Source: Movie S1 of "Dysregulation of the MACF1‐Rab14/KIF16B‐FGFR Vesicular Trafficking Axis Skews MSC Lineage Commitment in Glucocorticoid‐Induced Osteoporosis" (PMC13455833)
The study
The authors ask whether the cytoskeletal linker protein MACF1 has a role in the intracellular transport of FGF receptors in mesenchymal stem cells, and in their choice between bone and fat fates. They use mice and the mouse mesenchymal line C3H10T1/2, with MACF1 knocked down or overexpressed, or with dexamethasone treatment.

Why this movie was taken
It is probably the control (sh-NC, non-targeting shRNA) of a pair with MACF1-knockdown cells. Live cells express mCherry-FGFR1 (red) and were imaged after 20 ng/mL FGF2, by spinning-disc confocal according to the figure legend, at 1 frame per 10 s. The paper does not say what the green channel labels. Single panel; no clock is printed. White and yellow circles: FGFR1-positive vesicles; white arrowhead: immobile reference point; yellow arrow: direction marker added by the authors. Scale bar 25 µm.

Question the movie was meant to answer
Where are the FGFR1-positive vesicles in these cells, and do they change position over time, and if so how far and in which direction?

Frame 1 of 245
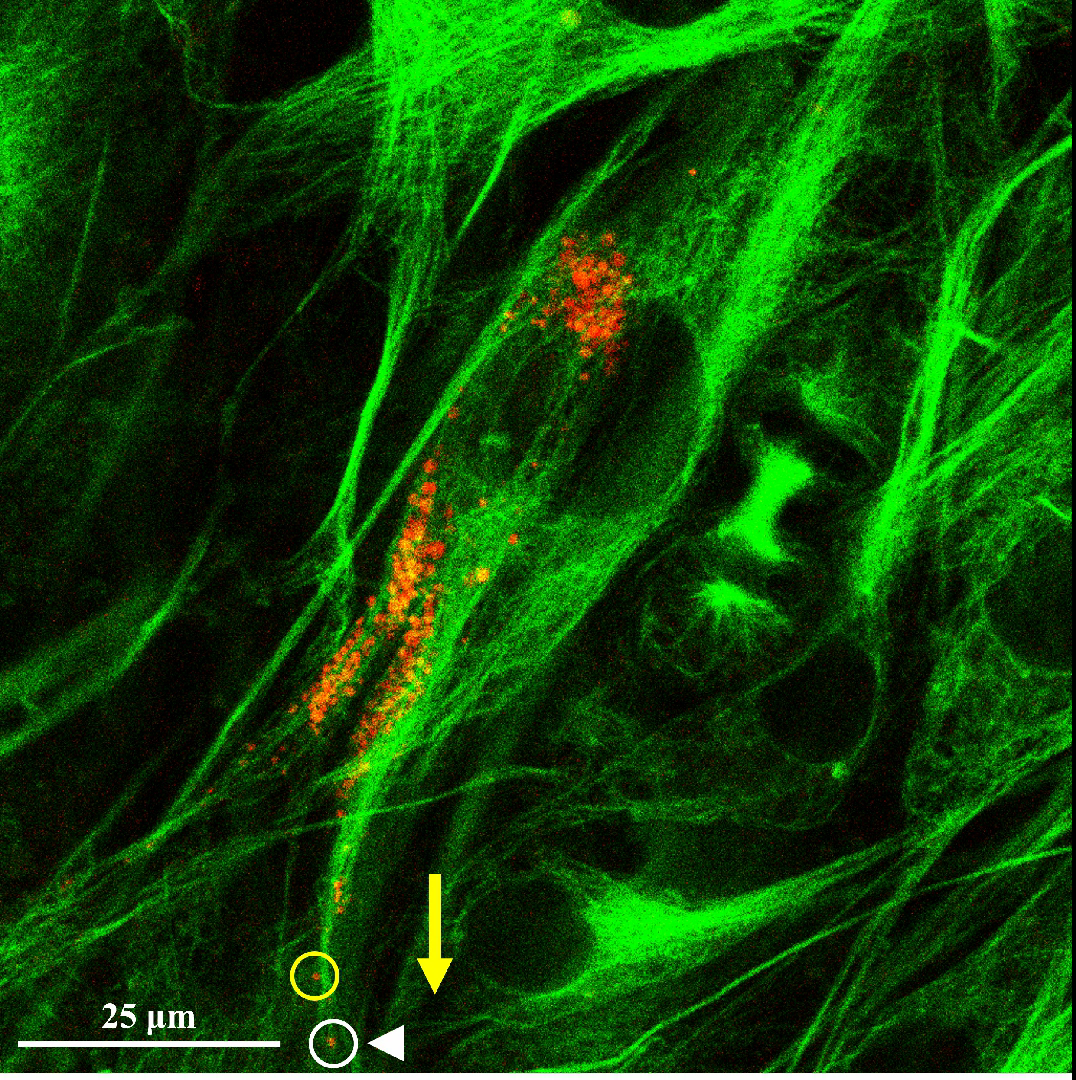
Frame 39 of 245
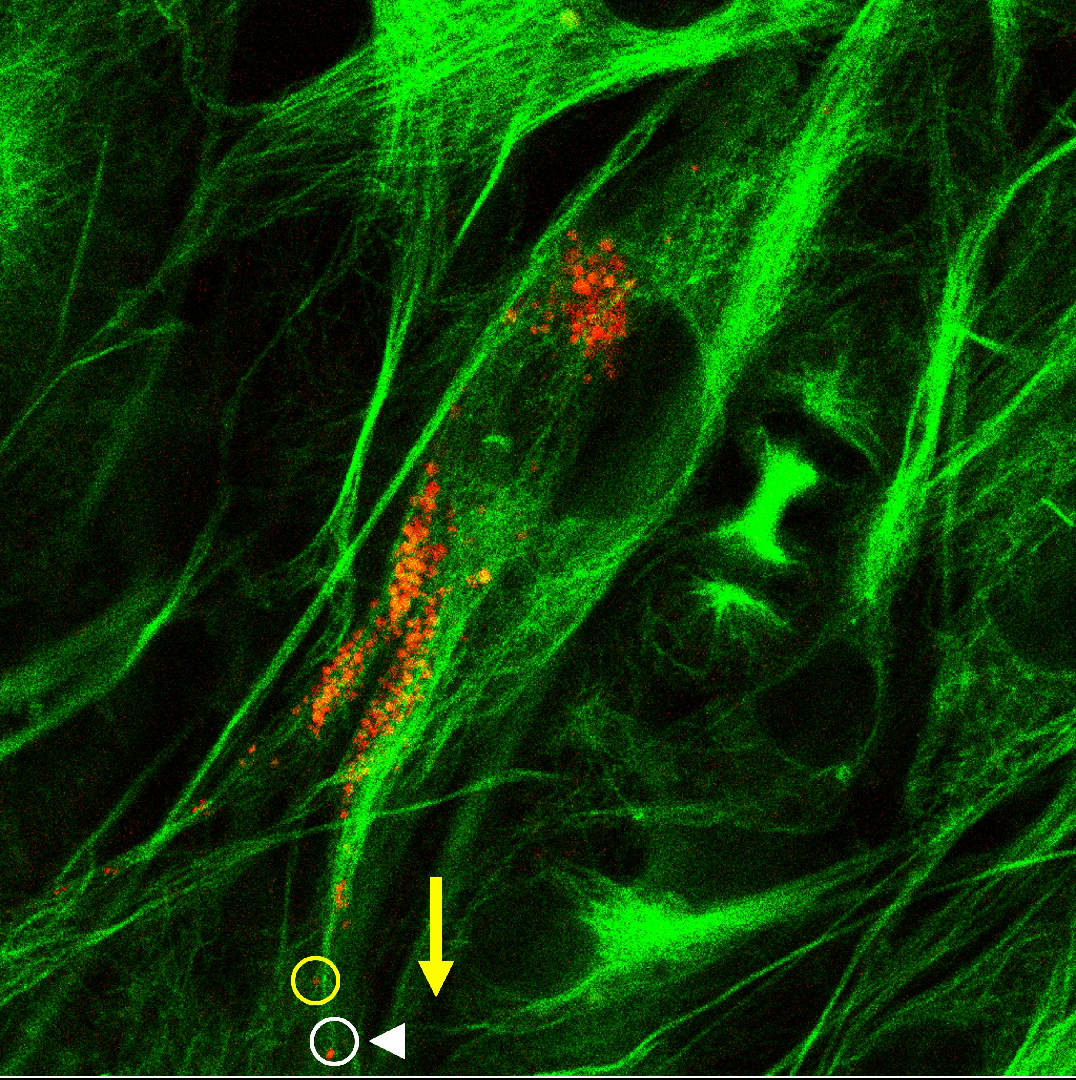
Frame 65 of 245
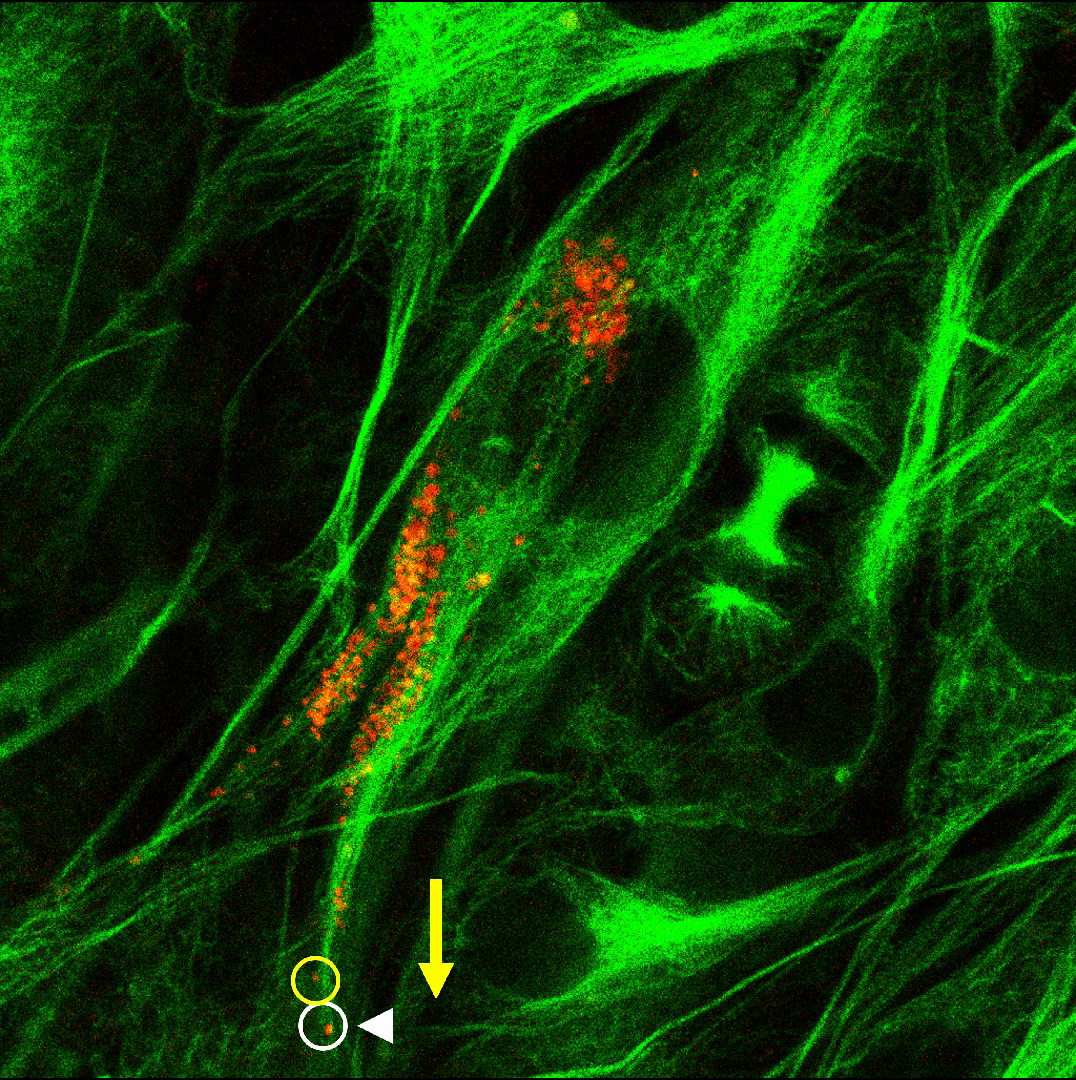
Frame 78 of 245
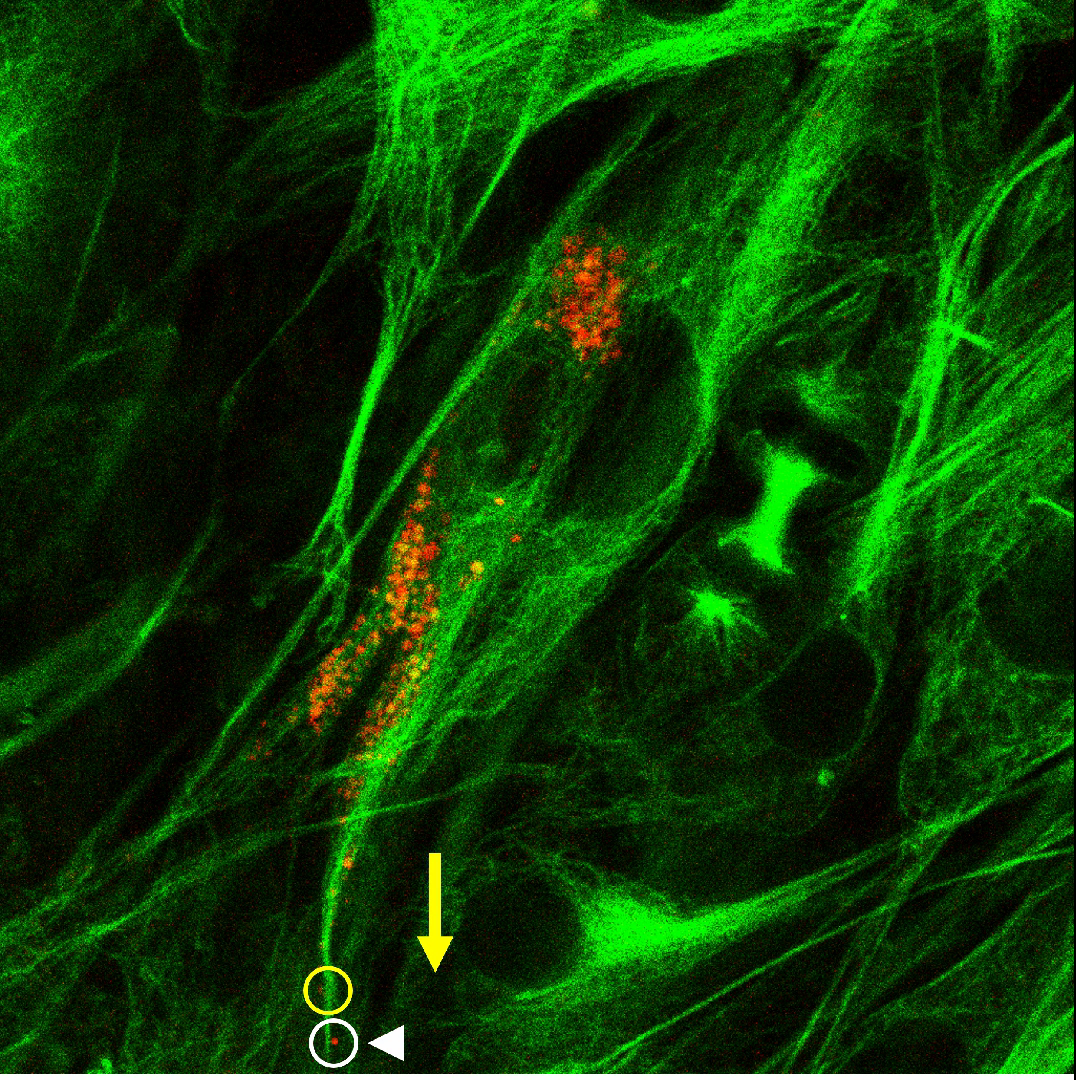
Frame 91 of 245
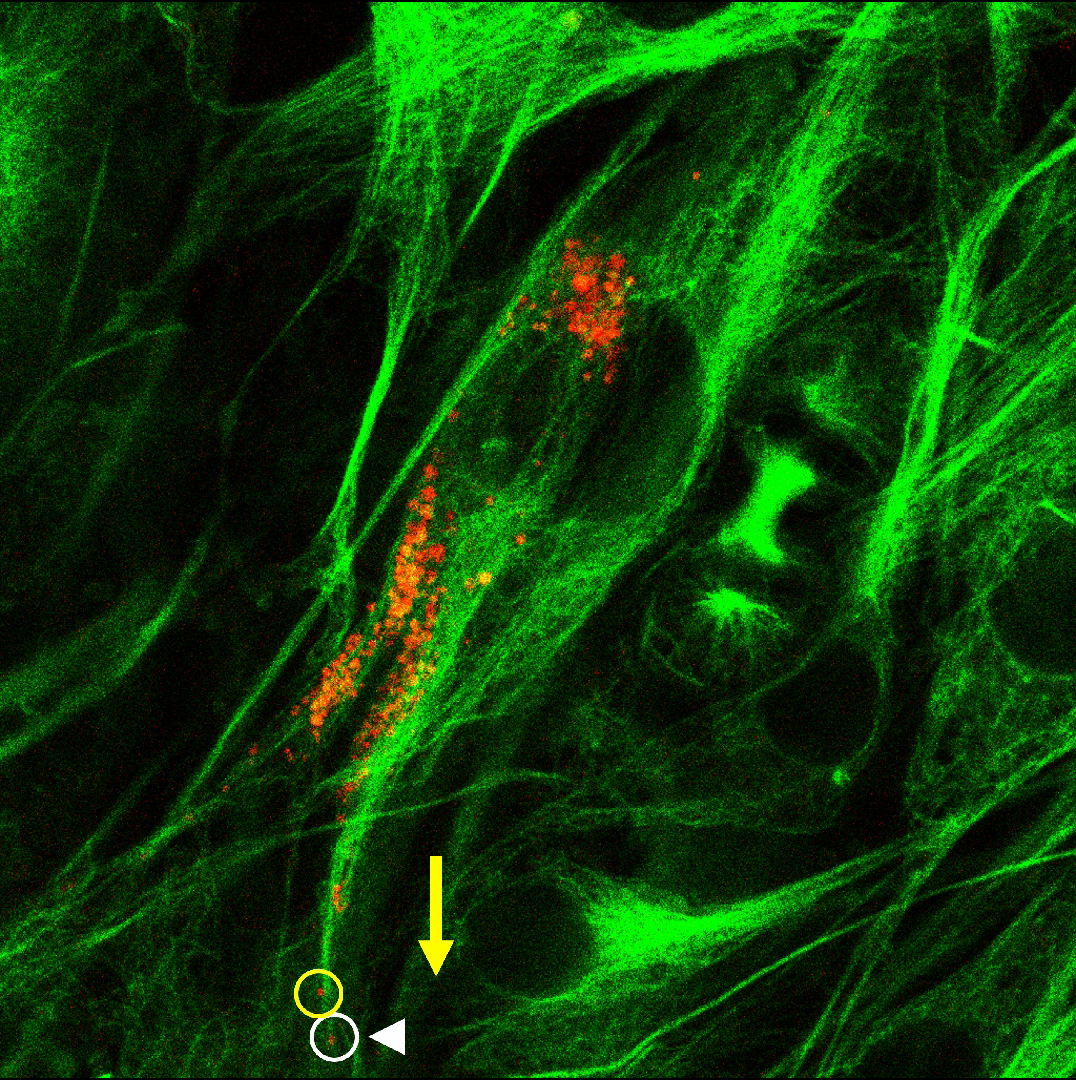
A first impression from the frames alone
The yellow track probably switches vesicles, which creates most of its outward displacement. Seen: the yellow circle jumps onto the spot that the white circle also marks at frame 169, goes back toward its old site at frame 195, and shares the white-circled spot again at frames 208 and 229. Notes from closer views record a faint spot persisting near the yellow-circled vesicle's own site. Inference: the roughly 6 µm outward yellow displacement is mainly reassignment between two vesicles. The vesicle itself probably shifts only about 1.6 µm, so the control's apparent outward transport may be overstated.

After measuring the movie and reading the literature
Marker hops between two vesicles, exaggerating transport
In this one control movie, the circle that seems to follow a receptor vesicle outward hops in 3 of 15 images onto a second, already marked vesicle, while the first stays within about 2 µm of where it began; the images also appear not to be shown in the order in which they were taken.

What could not be tested comes first: raw, time-stamped data and the source figures were not available, and two of 15 images hide the key site under the circles.

The movie is meant to show FGFR1 vesicles travelling outward along one process of a control mesenchymal cell. Its 245 frames are 15 different images, which I registered before locating spots and circles.

Two spots lie near the end of the process. The upper one, circled in yellow at the start, is detected in 13 of 15 images and moves 1.6 µm. The yellow circle moves 6.6 µm. It sits on the spot inside the white circle in 3 of 15 images (12, 13, 15), returning to the upper spot in between at 14. In image 15 the upper spot is uncovered, 4.5 µm behind. In 12 and 13 only remnants show beside the rings. Keeping each spot's identity is cheaper than swapping in 12 of 12 testable steps. The first reader was right: about three quarters of the displacement is reassignment. The 'immobile reference' arrowhead also moves 2.4 µm. Why the circle was moved is untested.

A second problem emerged. Ordering the images by likeness gives one sequence from four measurements, and it is not the one shown. Tissue warp alone gives the same sequence bar one neighbour swap, and the result survives correction for focus. The method recovers S4's shown order in green, and S2's and S3's apart from the opening still. Against this, the shown order is better than chance and correlates 0.72 with the recovered one, focus correlates with both, and the upper spot's path is no shorter in the new order. I infer a partial rearrangement, about 90% likely, time direction unknown.

The other three FGFR1 movies show no two circles on one spot; S2 is a clear negative, S3 and S4 are too crowded to exclude it. The claim covers this movie alone.

The paper cites this movie for 'extensive, long-range trajectories' and reports about 0.35 µm/s. The upper vesicle's net rate would be about 0.01 µm/s if each image is 10 s. That does not refute a mean from n = 10, and published speeds for Rab14/KIF16B cargo make it plausible. Linking errors are a known hazard of tracking (abstracts only). This is an ordinary tracking artefact with no new biology; it means only that the illustrative control movie cannot by itself support the transport claim.

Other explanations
(a) True transport with exchange (the lower vesicle leaves, the yellow one takes its place, a new one appears at the upper site), about 4%. For: images are nominally 10 s apart, and 0.35 µm/s allows 3.5 µm per step. Against: swap costs more in 12 of 12 steps; the final step needs 5.0 µm; the exchange would have to reverse at image 14.
(b) Fusion at 12, 13 and 15, about 1%. Against: two spots in 14 and 15, remnants in 12-13.
(c) Drift, about 1%. Against: registration.
(d) Circles as loose region marks, not a track, about 1%. The caption calls them FGFR1-positive vesicles with an arrow for trafficking direction.
(e) For the order only: reversible focus or cell movement mimicking a sequence, about 10%. Focus index correlates with both orders, but the warp result survives removing it.

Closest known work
Nearest opened: PMC13455833 (source, passages), which cites this movie for long-range outward transport and in the passages read does not note the switch; what is left as new is only the re-reading of this movie. Also opened: PMC10494930 (KIF16B/Rab14 in macrophages, passages), quoting about 0.35 µm/s for MT1-MMP vesicles and 0.25-0.30 µm/s for KIF16B gliding and early endosomes; different cargo, nothing on annotation; it makes the paper's mean speed plausible. Not opened, search abstracts only: PMC5907143 (trajectories inevitably contain linking errors when particles are fast relative to density), PMC13717127 (linking ambiguity with crowding and blinking), PMC4334513 (MSD errors and biases): the same general error class, other systems.

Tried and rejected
Drift: rejected. Repeated images among the 15: none (highest green correlation 0.96). Loss of the upper spot at the end: rejected. Upper spot in images 12-13: covered, remnants only. Bleaching as a clock: mean red and green not monotonic, so time direction not fixed. Circle switch in S2-S4: not seen. Vesicle-position ordering as an independent seriation: a check printed nothing and a check stopped after the focus test, so that ordering was not obtained; the vesicle nearest-neighbour distance was only compared between orders (6.79 px recovered, 7.95 shown). Opening stills of S2 and S3 match the last image best (0.90, 0.96) against 0.81 with the second; misplaced title still or reversed playback is undecided.

